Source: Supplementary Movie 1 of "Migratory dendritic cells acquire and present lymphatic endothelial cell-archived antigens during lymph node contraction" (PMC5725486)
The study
The authors vaccinate or infect mice and ask how antigen held by lymphatic endothelial cells (LECs) in lymph nodes comes to be presented to T cells, and which dendritic cells are involved.

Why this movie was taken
It is one of a set made to watch transferred dendritic cells near LECs. Prox1-tdTomato mice (LECs red) were given Alexa Fluor 488-labelled ovalbumin (antigen, green) with poly(I:C) and anti-CD40. Eleven days later, bone marrow-derived dendritic cells from actin-CFP mice (cyan, called blue in the paper) were injected into the footpad. The next day the popliteal node was removed, kept warm and imaged by multi-photon microscopy: 39-42 planes 3 µm apart, about one stack per minute for about 30 min, with colours unmixed by software. Single panel, apparently a cropped region; printed clock 00:00 to 30:51 (read as min:s); scale bar 7 µm. The supplement is unclear whether the LECs in this movie were chosen as antigen-bearing or antigen-free.

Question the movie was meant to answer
Do the dendritic cells come into contact with LECs, for how long, and is antigen present there?

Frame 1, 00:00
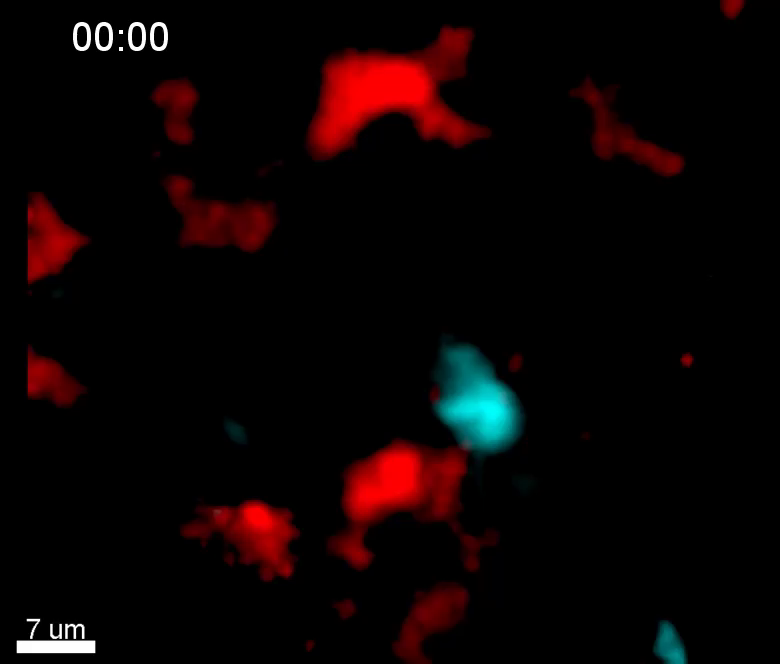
The lymphatic endothelial cells (LECs) here line and span the node's lymph sinuses, the route by which dendritic cells draining from the footpad normally enter. In earlier vaccination studies, LECs held antigen for weeks without presenting it to T cells themselves, so it had to pass to dendritic cells, which carry the MHC and costimulatory molecules needed to present it. This experiment supplies dendritic cells eleven days after the ovalbumin, so antigen they acquire in the node would probably come from such a store.

At the start, the Prox1-tdTomato LECs appear as separate bodies with short arms, several curving around dark spaces that probably hold unlabelled lymphocytes or sinus lumen. One CFP dendritic cell, about 10 µm long, already lies against the arm of an LEC: its rounded, brighter end meets the arm's tip, while its dimmer end points away. A second dendritic cell is only partly in view. The close apposition suggests contact, but with planes 3 µm apart the two could still lie at different depths, and one time point cannot separate a lasting engagement from a passing one.

Ovalbumin is not clearly detectable. Pale specks at the apposition and on the neighbouring ragged LEC could be antigen or merely overlapping signals, so transfer cannot be inferred yet.

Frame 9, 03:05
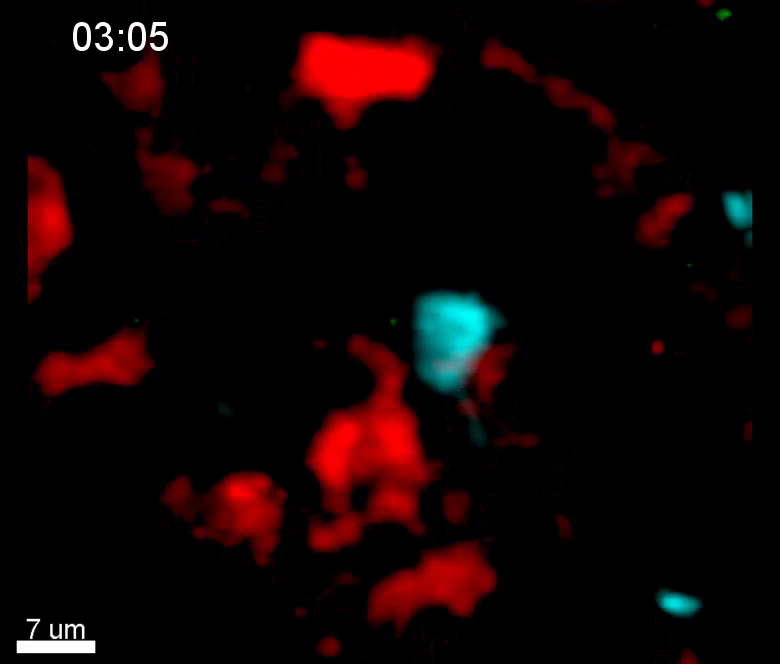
The dendritic cell crawls away from the LEC body it first lay against, but stays among LEC processes. It shifts by about 6 µm in three minutes; the LECs and a small fixed landmark move only 2-3 µm in the same direction, so about 4 µm is the cell's own movement. Its whole outline moves, not just one end. Its actin cortex is probably active: the cell rounds up, then broadens at the end away from the LEC body while a thin process trails from the other end among small Prox1-tdTomato pieces, as an advancing front and trailing rear would look.

The contact is changing hands. The LEC arm that met the cell at the start no longer touches it, while another LEC process lies alongside, and from 02:03 tdTomato overlaps the dendritic cell's lower end. Most LEC outlines change together, so a shift in depth probably contributes.

The pale patch there needs only tdTomato and CFP overlapping, not antigen. Tiny ovalbumin-channel specks now appear, the nearest about 2-4 µm outside the dendritic cell. The ragged LEC's bright spot peaks and fades without any excess in the ovalbumin channel, so antigen transfer remains unshown.

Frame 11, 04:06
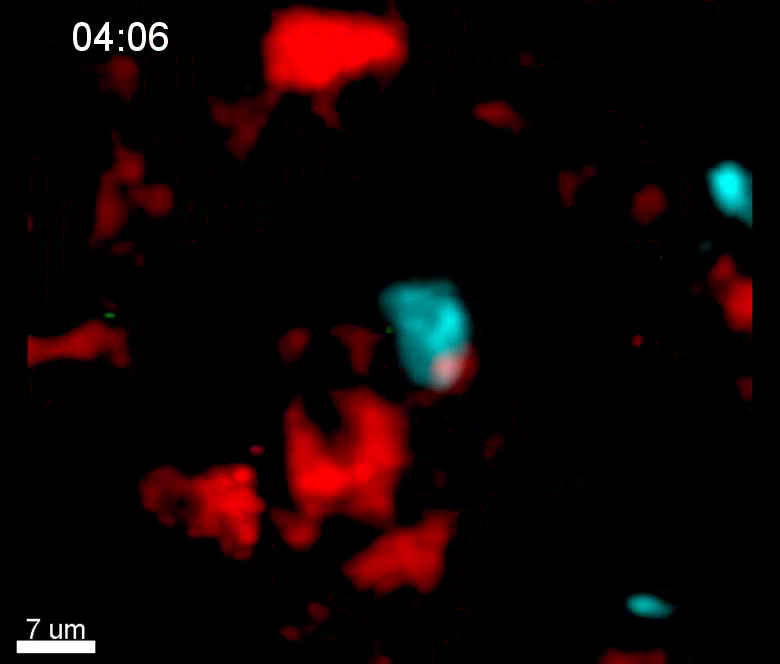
The dendritic cell is holding its place against the LEC process. It moves about 2-3 µm, but the LECs and the small dendritic cell near the edge move much the same way, so nearly all of this is tissue drift. Its cortex still remodels within the minute: the thin trailing process is no longer visible, and the far end spreads into a blunt corner, as if the cell were probing while staying anchored.

The tdTomato overlap has condensed into a round patch about 3 µm wide at the cell's lower end, with more tdTomato wrapping its outer edge. Probably an LEC process is pressed against or beneath the dendritic cell; an engulfed LEC fragment is possible but unproven. The nearby LEC's arm now looks detached and its body notched, more likely a depth change than real severing.

One ovalbumin speck, beside a different LEC's arm, travels with the tissue and so may be real antigen. Another now lies at the dendritic cell's edge, but uptake is not shown.

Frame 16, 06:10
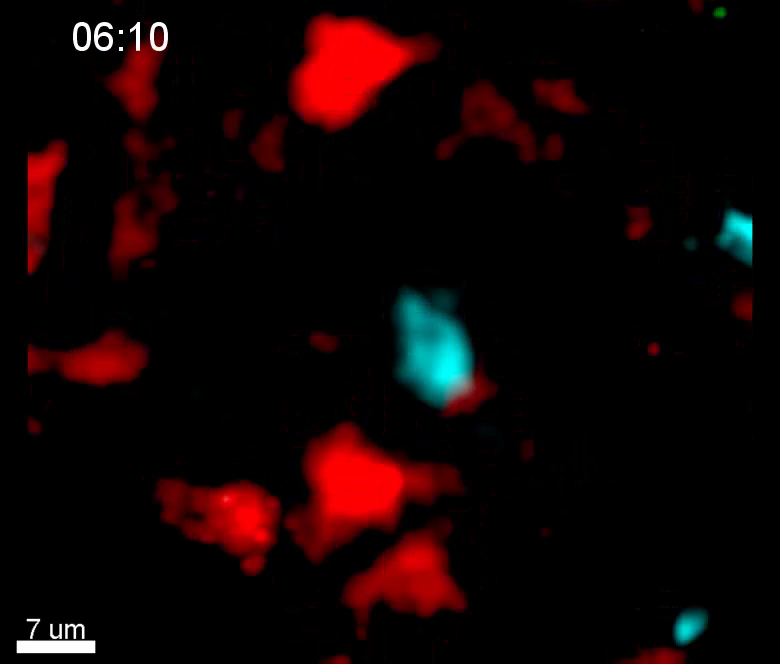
The dendritic cell stays engaged with the LEC process: about ten minutes' worth of contact is not yet reached, but six minutes have passed without it leaving, and its roughly 2 µm shift again follows the LECs. It is still reshaping: its far end narrows to a point, then splits into a blunt lobe and a fainter bump, while CFP becomes brightest at the contact end. Cytoplasm may be gathering there, though a depth change could do the same.

The tdTomato overlap slides to the cell's flank, then ends as a thin strip at its lower end with most of the process outside. That favours an LEC process pressed against the surface over an engulfed fragment. The nearby LEC's notch fills within a minute, supporting a depth change.

The ovalbumin speck at the dendritic cell's edge separates from it by about 2 µm, then vanishes, giving no sign of uptake. The speck beside the other LEC's arm is also gone, weakening my earlier reading of it as antigen. The ragged LEC's pale spot returns and dims; it could be a vesicle, but overlapping channels do not identify ovalbumin.

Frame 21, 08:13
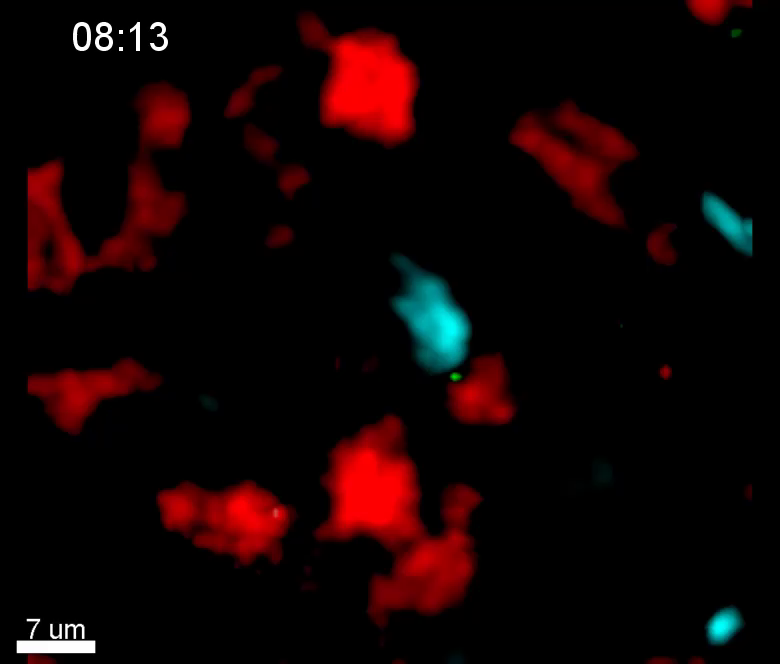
The dendritic cell is again moving against the tissue, now shifting away from the LEC process. It advances roughly 3 µm toward its far end while neighbouring LECs and small landmarks drift mostly the other way or sideways. Its far end sharpens, then forks into thin projections as the contact end pulls back, as if actin-driven protrusion and rear retraction were moving it; a depth change could exaggerate this.

The tdTomato overlap is still broad a minute in, then disappears, leaving a narrow gap of about 1 µm. None visibly leaves with the dendritic cell, further weakening the engulfed-fragment reading. The contact is therefore looser than "anchored" implied, although the cells remain adjacent and a thin, dim process could still bridge them.

An ovalbumin-channel speck, under 1 µm wide, now sits in this gap. It is the best-placed antigen candidate so far, but one time point cannot show which cell holds it or whether it transfers.

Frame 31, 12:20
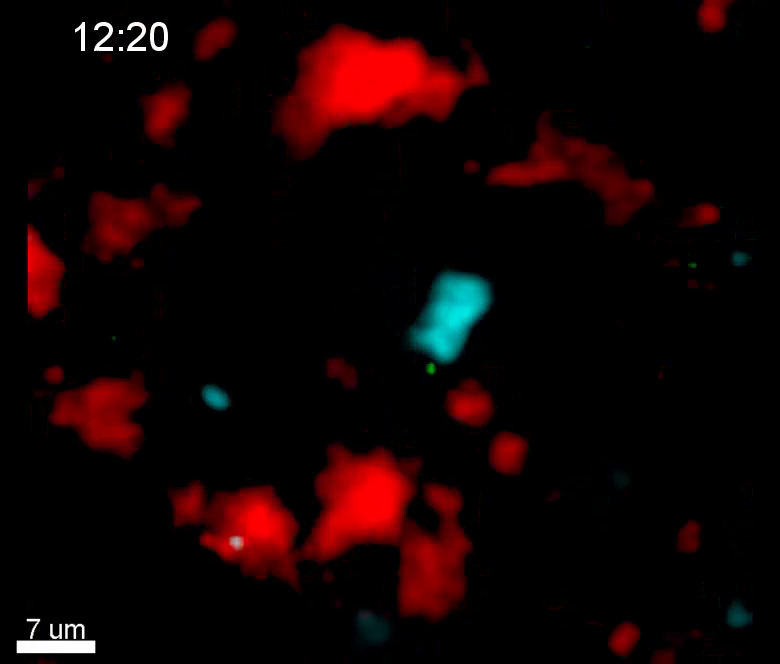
The dendritic cell has not left. It swings its free end from one side to the other while its lower end stays near the LEC process, so the directed departure I suggested at 08:13 now looks like part of this probing. About a minute in, its free end sweeps out as a long curved arm. It then folds into a hook around a dark space, perhaps an unlabelled lymphocyte, before the cell draws into a compact block about 9 µm long. Membrane extending and retracting this fast is typical of actin-driven dendrite scanning.

Contact with the LEC is intermittent: a slim tdTomato arm reaches the lower tip at 09:15 and is about 2.5 µm away at 10:17; an LEC process comes back to within 1 µm at 11:18, and the gap is 2 µm again at 12:20. Movement of either cell or a depth shift could explain this.

The ovalbumin speck persists, making it a much better antigen candidate. It overlaps the tdTomato arm at 09:15, then sits at or just beyond the dendritic cell's tip as the gap opens. That sequence fits a hand-over, but the speck stays within about 3 µm of one place in the tissue and never clearly enters the cell, so it fits equally well an immobile deposit that the probing tip keeps approaching.

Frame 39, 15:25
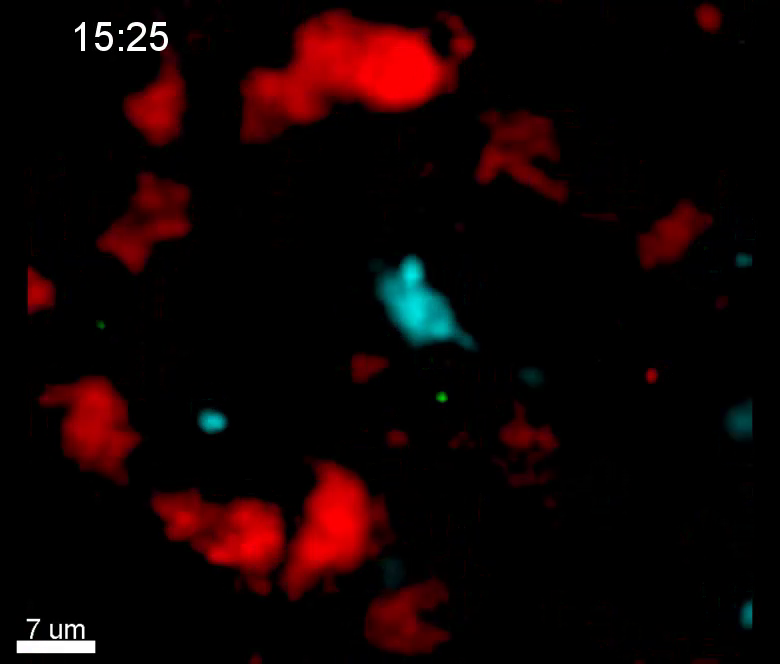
The ovalbumin speck and the dendritic cell come apart, so the hand-over I considered at 12:20 is not supported. The cell first opens into a ring about 8 µm wide around a dim centre; within a minute it has filled in and sent a short, faint point to within about 1 µm of the speck. By 15:25 it is elongated, with a knob at one end and a thin process at the other, and lies 4-5 µm from the speck. That gap opens in the last minute, when the speck shifts about 3 µm while the dendritic cell's centre and a small CFP body nearby each shift under 1 µm. The dendritic cell is therefore not simply crawling off: the speck may have moved on its own, in an unlabelled cell or thin process, or a second speck may have come into the imaged depth.

The ring is probably a membrane cup or veil, an actin-driven shape used in sampling, although an unlabelled cell, a vacuole or a depth change could look the same.

No LEC process clearly touches the cell in this interval, the nearest tdTomato staying 1-3 µm away; pieces come and go, suggesting depth shifts. The ragged LEC's pale spot fades, while another briefly appears where dim CFP meets a lower LEC, favouring signal overlap over antigen. A separate ovalbumin speck appears beside the side LEC, far from the dendritic cell.

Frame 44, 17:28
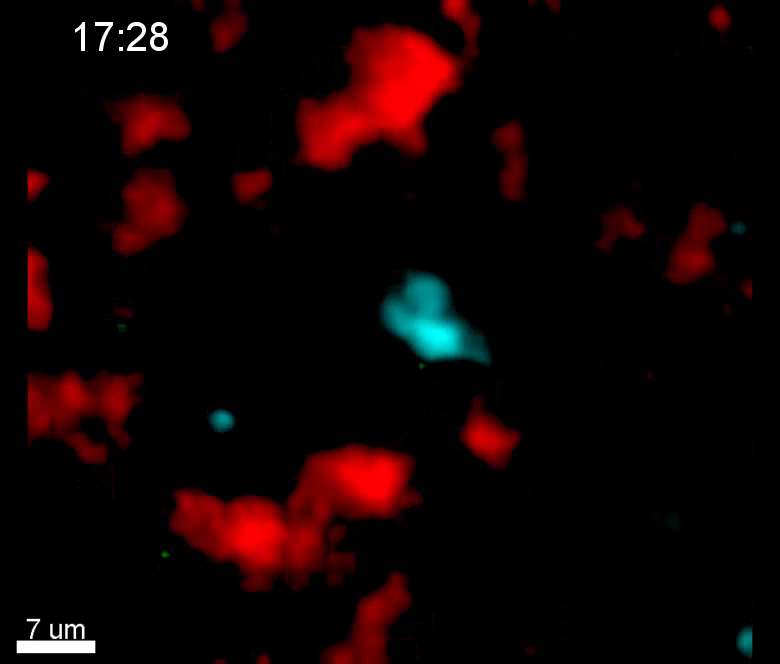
The dendritic cell keeps probing beside the LECs without clearly touching one. It moves about 2 µm back toward the LEC process, no more than nearby tissue shifts. Its thin trailing process disappears as CFP concentrates at that end; the opposite side spreads into a broad, thin sheet around a dim hollow, then becomes a rounded lobe. A dim point now extends toward the LEC, still about 3 µm short. Actin probably drives these cycles of spreading and retraction, although depth changes may contribute.

The bright ovalbumin speck is absent at 16:27. A fainter one then lies within about 1 µm of the dendritic cell, almost 4 µm from its 15:25 place in the tissue but only about 1 µm from where a speck sat at 14:23. It may be that earlier speck seen again, or a second one; I cannot claim uptake.

A separate speck stays near a side LEC throughout, shifting with the tissue beside a faint tdTomato fragment, and another now appears just beyond the far tip of the lower, ragged LEC in two successive minutes. Both could be LEC-held or extracellular antigen, but the dendritic cell is nowhere near them.

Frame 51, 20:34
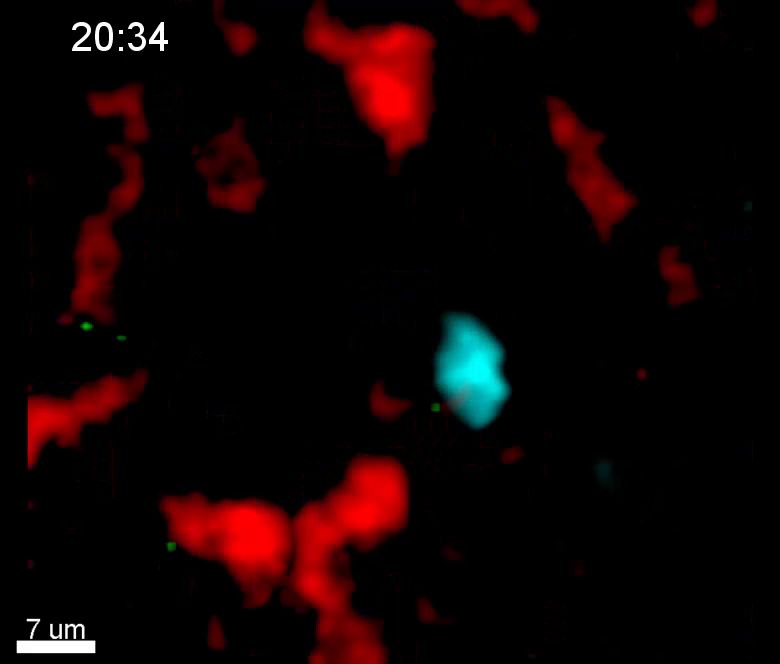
The dendritic cell returns to the LEC processes, coming back to within about 1 µm of an ovalbumin speck that lies beside LEC fragments. It shifts only sideways for the first minute, then extends its lower end and brings its body after it, ending 4-5 µm nearer the lower LECs, which move under 2 µm. Most of this comes in the last minute. By 20:34 it is a compact oval about 10 µm long, as if an actin-driven probe had been followed by contraction of the rear.

At 18:30 the speck sits between two tdTomato pieces, some 3 µm from the dendritic cell. A minute later the cell's tip lies beside it, overlapping an LEC fragment; now a thin tdTomato strip runs from near the speck onto the cell's flank. The speck barely moves in the tissue meanwhile, so the cell comes to it. This is the best case so far for antigen at an LEC contact, but the speck stays about 1 µm outside the CFP, so uptake is not shown.

Specks beside two other LECs reappear near their earlier positions after dropping out, which suggests fixed deposits seen intermittently as depth shifts; disappearance alone was weaker evidence against antigen than I implied at 06:10.

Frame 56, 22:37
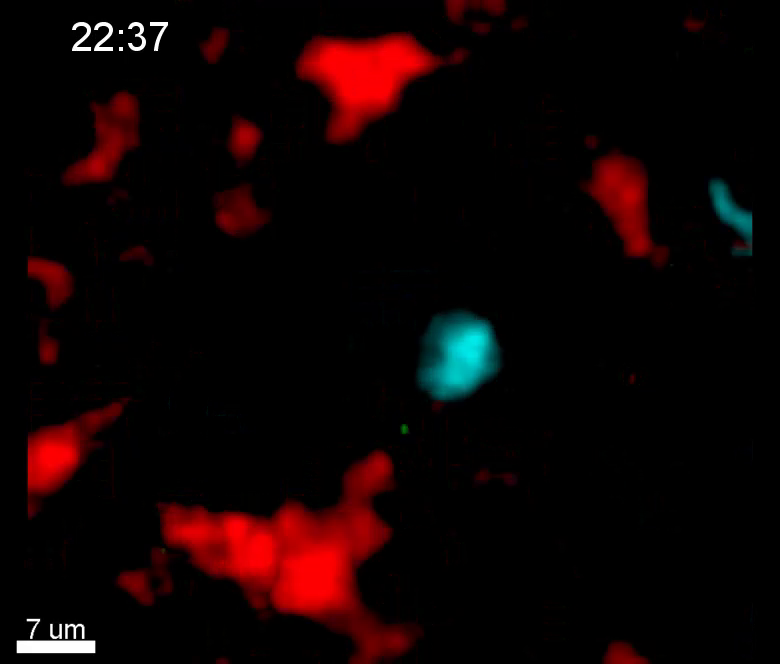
The dendritic cell stays where it approached the LEC processes but pulls in its probe and rounds up, from an oval about 10 µm long to a disc about 8 µm across. Its centre moves under 2 µm, so the advance has stopped; actin-driven contraction between probing cycles would explain this, although a long axis tilting in depth could look the same.

Contact is again brief. At 21:35 a short point on the cell's lower side meets the end of a tdTomato process about 5 µm long; a minute later only a faint scrap of it remains beneath the cell.

The ovalbumin speck is barely detectable at 21:35. One then appears about 4 µm from the dendritic cell, between it and the lower LEC's arm. If it is the same speck, it has separated again, mainly because the cell draws back while the speck moves little with respect to the tissue; uptake gains no support. The speck beside the lower LEC's far tip persists but dims, now next to a tdTomato fragment. That proximity is compatible with LEC-associated antigen without proving it.

A slender arm, probably another dendritic cell's, enters near the side LEC, where a CFP cell lay earlier, without clearly touching the LEC.

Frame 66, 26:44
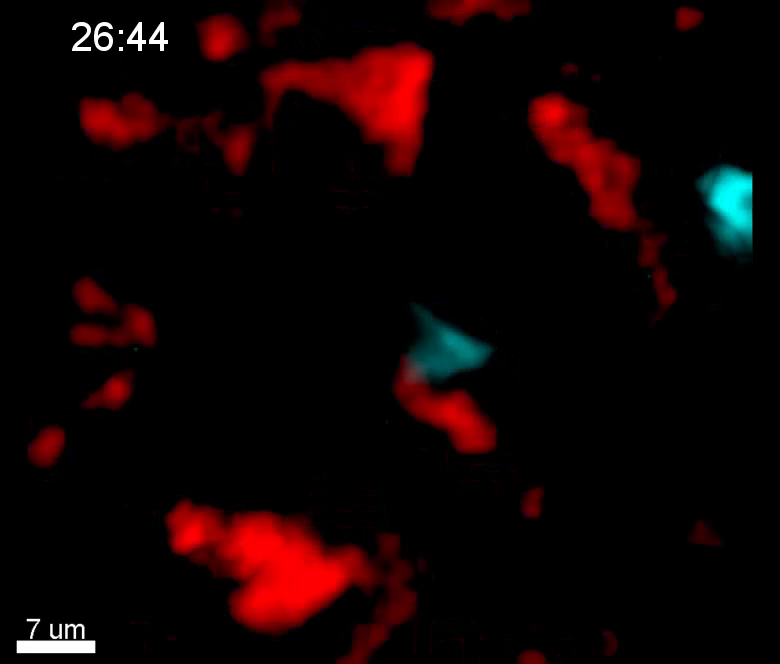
The dendritic cell settles against an LEC process and stays there, its steadiest apparent contact since the early minutes. Its centre moves under 2 µm, while tdTomato overlaps or abuts its lower edge from 23:39 onward, so "brief" at 22:37 was premature. By 26:44 a curved LEC process about 12 µm long runs up to that corner, probably a branch only partly in view before. Depth overlap still cannot be excluded.

The cell meanwhile changes from a disc to a dimmer, pointed triangle. Its visible area falls by about a third and its brightness by nearly half, which argues against a body merely spreading into a thin veil, since that should widen the footprint. It is more likely sliding partly out of the imaged depth, perhaps while reshaping. A general loss of CFP signal is excluded because the second dendritic cell brightens over the same minutes.

The ovalbumin speck stays about 5 µm away through 24:40 and is then undetectable, without approaching the cell; uptake gains no support. The pale patch needs only CFP and tdTomato overlap. Faint specks recur beside other LECs.

The second dendritic cell's body enters view and extends a short probe to about 2 µm from the side LEC at 25:42, then retracts it.

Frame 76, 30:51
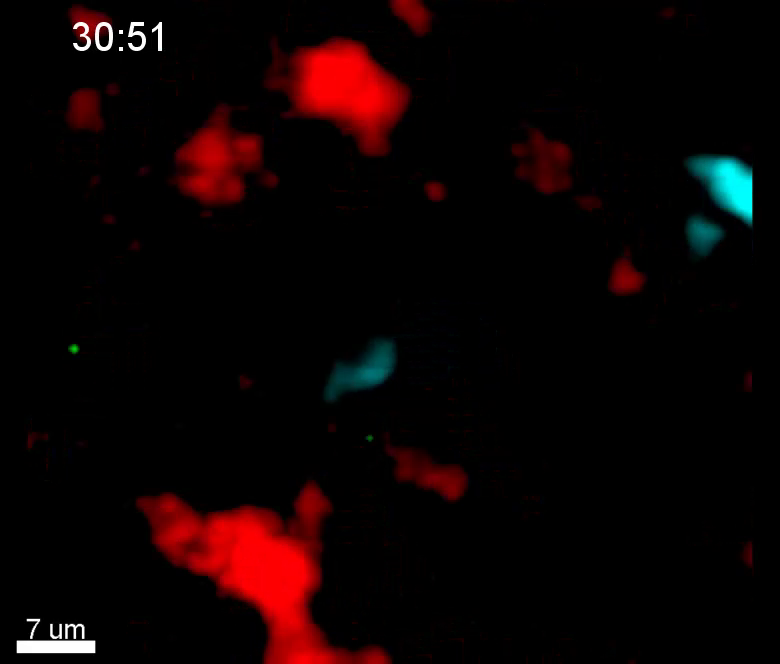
The dendritic cell disengages from the LEC process, while an ovalbumin speck stays behind in the tissue near the LEC. The gap is under 1 µm at 27:45 and widens to 5-6 µm by 30:51. The dendritic cell moves about 7 µm while the tissue drifts 2-3 µm the same way, so it probably crawls about 5 µm, its blunt body becoming a slim shape with a narrow lower end. Its visible area roughly halves as it dims, so it is also leaving the imaged depth, and the slim shape may be only its edge. The "settled" contact at 26:44 therefore lasted only a few minutes.

The speck overlaps the tdTomato process at 27:45 and 28:47, then lies at its edge and finally just beyond its fading tip, drifting with the tissue and staying 4-5 µm from the dendritic cell. An LEC could be holding it, but the overlap is lost as the visible process changes shape around it, so an extracellular deposit or an unlabelled cell remains possible. The speck beside the side LEC also persists as nearby tdTomato fragments fade, so its holder is uncertain too.

Over this half hour, the dendritic cell repeatedly returns to LEC processes for apparent contacts lasting minutes, with scarce antigen nearby. Uptake is never shown, and transfer of material too small or dim to detect remains possible.

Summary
Lymphatic endothelial cells (LECs) line the node's sinuses and, in other work, archive vaccine antigen that they do not present to CD8 T cells themselves but pass to migratory dendritic cells (PMC10957963). Here one transferred CFP dendritic cell searches a small area among LEC processes instead of crossing it. By 03:05 it has crawled about 4 µm from the LEC body it first lay against, yet to about 07:00 it abuts LEC processes, mostly drifting with the tissue after that move. It loosens by 08:13, meets a slim LEC arm at 09:15, and touches none clearly while probing until 18:30. It returns at 19:31-20:34 to within about 1 µm of an ovalbumin speck beside LEC fragments. It lies against an LEC process again from 23:39 to 26:44, is barely separated at 27:45, and is 5-6 µm away by 30:51 while a speck stays behind. Cycles of extension and rounding, probably actin-driven, accompany these approaches. LECs mostly stay in place; much of their apparent change is probably tissue moving through the imaged depth.

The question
Partly. The dendritic cell makes repeated apparent contacts with LECs: about 7 minutes early (00:00-07:11, begun before recording), one at 09:15, briefer ones at 19:31-21:35, and about 3-4 minutes from 23:39, together 16 of 31 time points. LEC processes are so dense that the same cell outline placed at random would touch them about as often (17-18 time points), so these contacts need not mean attraction; with 3 µm planes, apposition cannot prove membrane contact either.

Antigen is scarce. About two specks are detected per time point, overlapping tdTomato no more often than chance, whereas the companion Supplementary Movie 2 shows about 18, half on LECs. There two dendritic cells shift only 1-2 µm in half an hour beside antigen-rich LECs; here the cell ends about 6 µm from its start after drift correction. Display settings could differ, but this movie looks like the antigen-poor case, with short, intermittent contacts; the supplement's labels for the two movies contradict each other. No speck clearly enters the dendritic cell, so transfer is not shown, and so few cells cannot establish a rule.

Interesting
The dendritic cell revisits the same neighbourhood, staying within about 5 µm of its average position after drift correction. LEC adhesion or chemokines may retain it, or packed lymphocytes may confine it. Confinement is fairly clear; its cause is a guess. Tracking near and far from antigen-bearing LECs, with CCR7 or ICAM-1 blockade, would test this.

The ovalbumin specks stay put while the dendritic cell comes and goes. From 08:13 one is detected at 19 of 23 time points within about 4 µm of a fixed place in the tissue, and another recurs beside the side LEC even when nearby tdTomato fades. They are probably immobile deposits, though detection gaps and jumps of about 3 µm leave room for several specks. Antigen could sit on matrix, in an unlabelled macrophage, or in a thin LEC process too dim to detect. I am moderately confident they persist, not about their holder. Macrophage and basement-membrane staining with electron microscopy could decide.

A tdTomato patch overlaps the dendritic cell from 02:03 to 07:11, then disappears. An LEC process pressed against it is likelier than nibbling of LEC membrane (trogocytosis), to which I give low confidence. Membrane-labelled LECs, finer optical sections and flow cytometry of sorted dendritic cells for LEC proteins would test it.

